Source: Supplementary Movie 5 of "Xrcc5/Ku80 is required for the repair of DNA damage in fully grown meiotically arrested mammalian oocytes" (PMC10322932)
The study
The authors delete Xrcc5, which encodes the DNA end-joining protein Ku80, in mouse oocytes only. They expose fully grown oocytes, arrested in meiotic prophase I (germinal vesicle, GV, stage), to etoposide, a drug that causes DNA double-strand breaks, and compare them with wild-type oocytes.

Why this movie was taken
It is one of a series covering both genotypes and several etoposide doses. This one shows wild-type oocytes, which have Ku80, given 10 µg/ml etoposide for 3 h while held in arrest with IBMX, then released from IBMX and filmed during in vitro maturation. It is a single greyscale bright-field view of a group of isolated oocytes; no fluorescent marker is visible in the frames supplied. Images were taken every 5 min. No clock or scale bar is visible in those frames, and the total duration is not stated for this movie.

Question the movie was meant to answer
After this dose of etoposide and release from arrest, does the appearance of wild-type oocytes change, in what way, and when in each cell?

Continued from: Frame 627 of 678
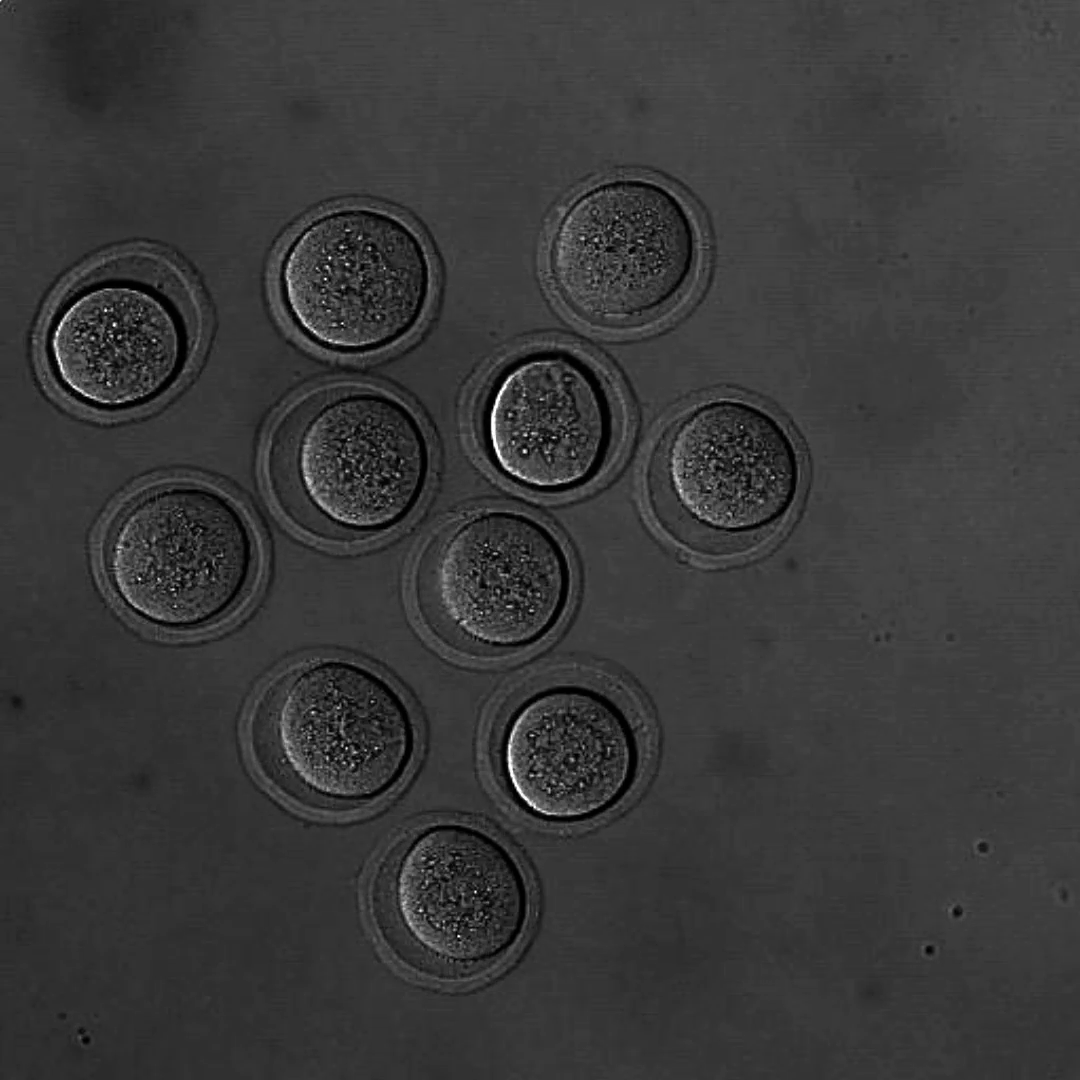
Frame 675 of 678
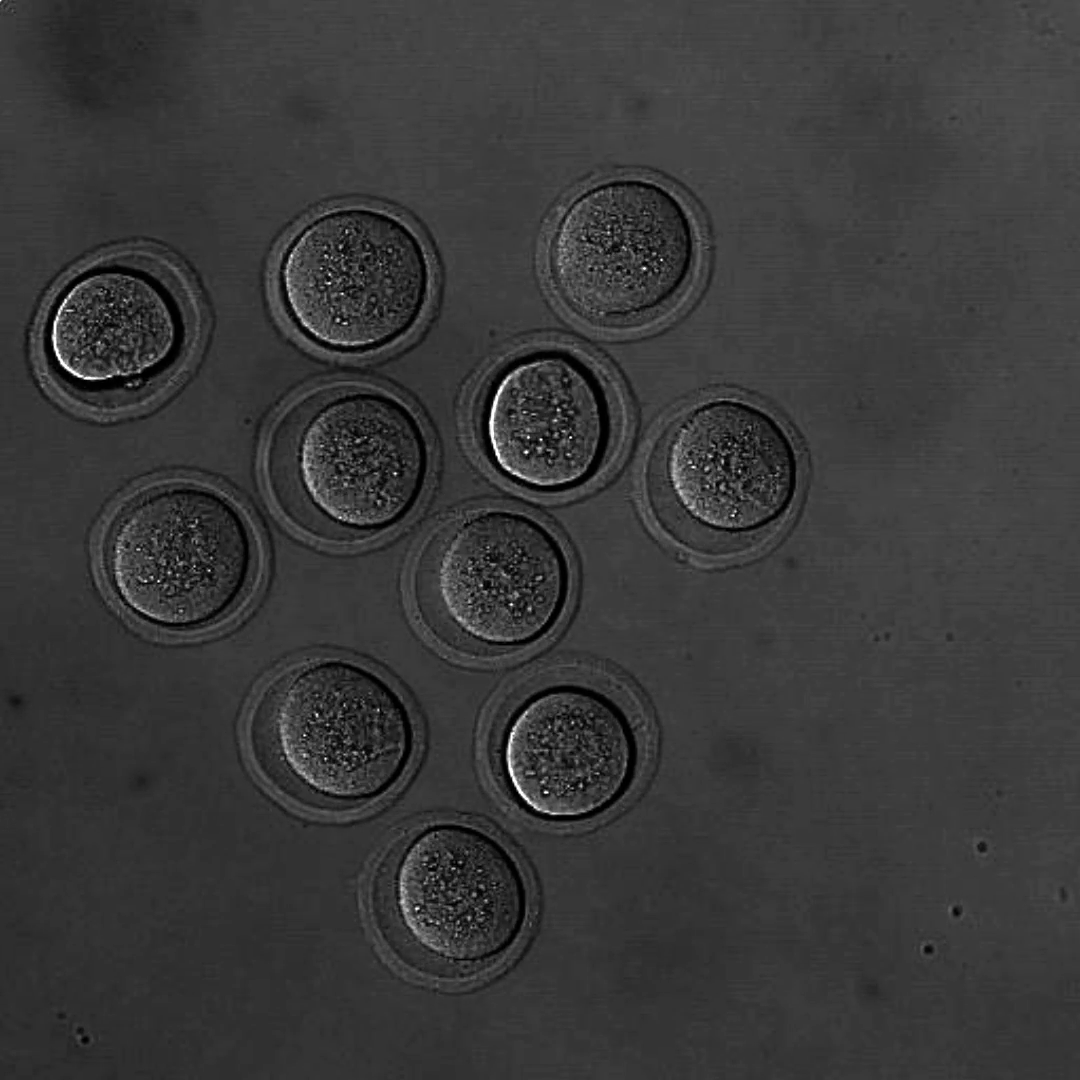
The outermost left oocyte, the last to lose its nucleolus, is probably beginning to extrude a first polar body about 13 hours into filming. One side flattens from about 770 minutes and the cell shifts away from that part of the zona. By 785–790 minutes the surface there is indented, with a small, irregular bleb in the widened perivitelline space.

Untreated wild-type oocytes in this study begin extrusion in the same way, with a flattening side and a tiny bleb about five minutes before a polar body stands out. Anaphase followed by cortical actomyosin contraction therefore fits best. It comes about 11.5 hours after probable germinal vesicle breakdown, later than the roughly nine hours usual in undamaged oocytes (PMC4667640). Early fragmentation cannot be excluded, because the movie ends before a rounded body separates.

The other ten oocytes stay round and undivided, whereas about nine of twelve untreated cells have extruded by this time. These wild-type oocytes entered meiosis after this dose, but most are delayed or held in meiosis I.

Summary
Fully grown mouse oocytes rest in prophase I because high cAMP, maintained here by IBMX, keeps CDK1 inactive. After release, CDK1 should dismantle the germinal vesicle, a spindle should form and move to the cortex, and APC/C should trigger polar body extrusion. Each image is held for about four video frames, so at one image per 5 min the film covers about 13 hours. These eleven wild-type oocytes were exposed to etoposide, which causes double-strand breaks. Their nucleoli disappeared, probably marking germinal vesicle breakdown, in five cells by about 40 minutes, ten by 90 minutes and the last by 100 minutes, close to the schedule of untreated oocytes. Granules then ringed clearer zones, and in two cells a clear zone came to face the cortex, probably where a spindle lay. No polar body appeared by 12 hours, when about eight of twelve untreated oocytes had one. Most cells were thus delayed or held in meiosis I, probably by spindle-checkpoint signalling. At about 13 hours the outermost left oocyte flattened, indented and formed a small bleb, probably the start of polar body extrusion. The other ten stayed round, and no cell clearly degenerated.

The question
Partly answered. Wild-type oocytes do change after this dose. All eleven lose the nucleolus: most show it in frame 1, ten lack it by frame 75, and the last loses it shortly afterwards, so the dose did not enforce prophase arrest. No polar body is visible in frame 539 or 627. One cell probably begins extrusion at about 13 hours (frame 675), but early fragmentation is not excluded. In the study's untreated wild-type movie, extrusion starts at about 9.5 hours and about nine of twelve cells have done it by the end, so the deficit is large, though this compares one movie per condition. Other work reports that etoposide leaves nuclear breakdown intact and blocks meiosis I through the spindle checkpoint (PMC4659839, PMC4667640). The film ends too soon to separate a permanent arrest from a delay. Nuclear breakdown is inferred, a polar body out of focus could be missed, and bright field shows neither DNA breaks nor the checkpoint. This movie alone cannot attribute any outcome to Ku80.

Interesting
The last oocyte to leave prophase was the only one that seemed to start dividing. A slower start might have allowed more time for repair, or it may simply have carried less damage; with one cell, coincidence is equally plausible. Confidence is low. Following many oocytes individually, then staining each for γH2AX, would test the link.

Two undivided oocytes, the lower-left one and the upper-left neighbour of the rightmost one, keep a granule-free zone facing the cortex late in the film (frames 581 and 627). If these are spindles, migration succeeded while anaphase did not. Confidence is moderate. Live tubulin and chromosome dyes, with an Mps1 inhibitor to release the checkpoint, would test this.

Many oocytes look slightly wider, by roughly 2% in diameter, in frame 75 than in frame 1; the outermost left cell hardly changes. They may be regaining volume after handling or a change of medium; focus could contribute. Confidence is low. Three-dimensional volume measurements with controlled osmolarity, with and without IBMX, would separate these.

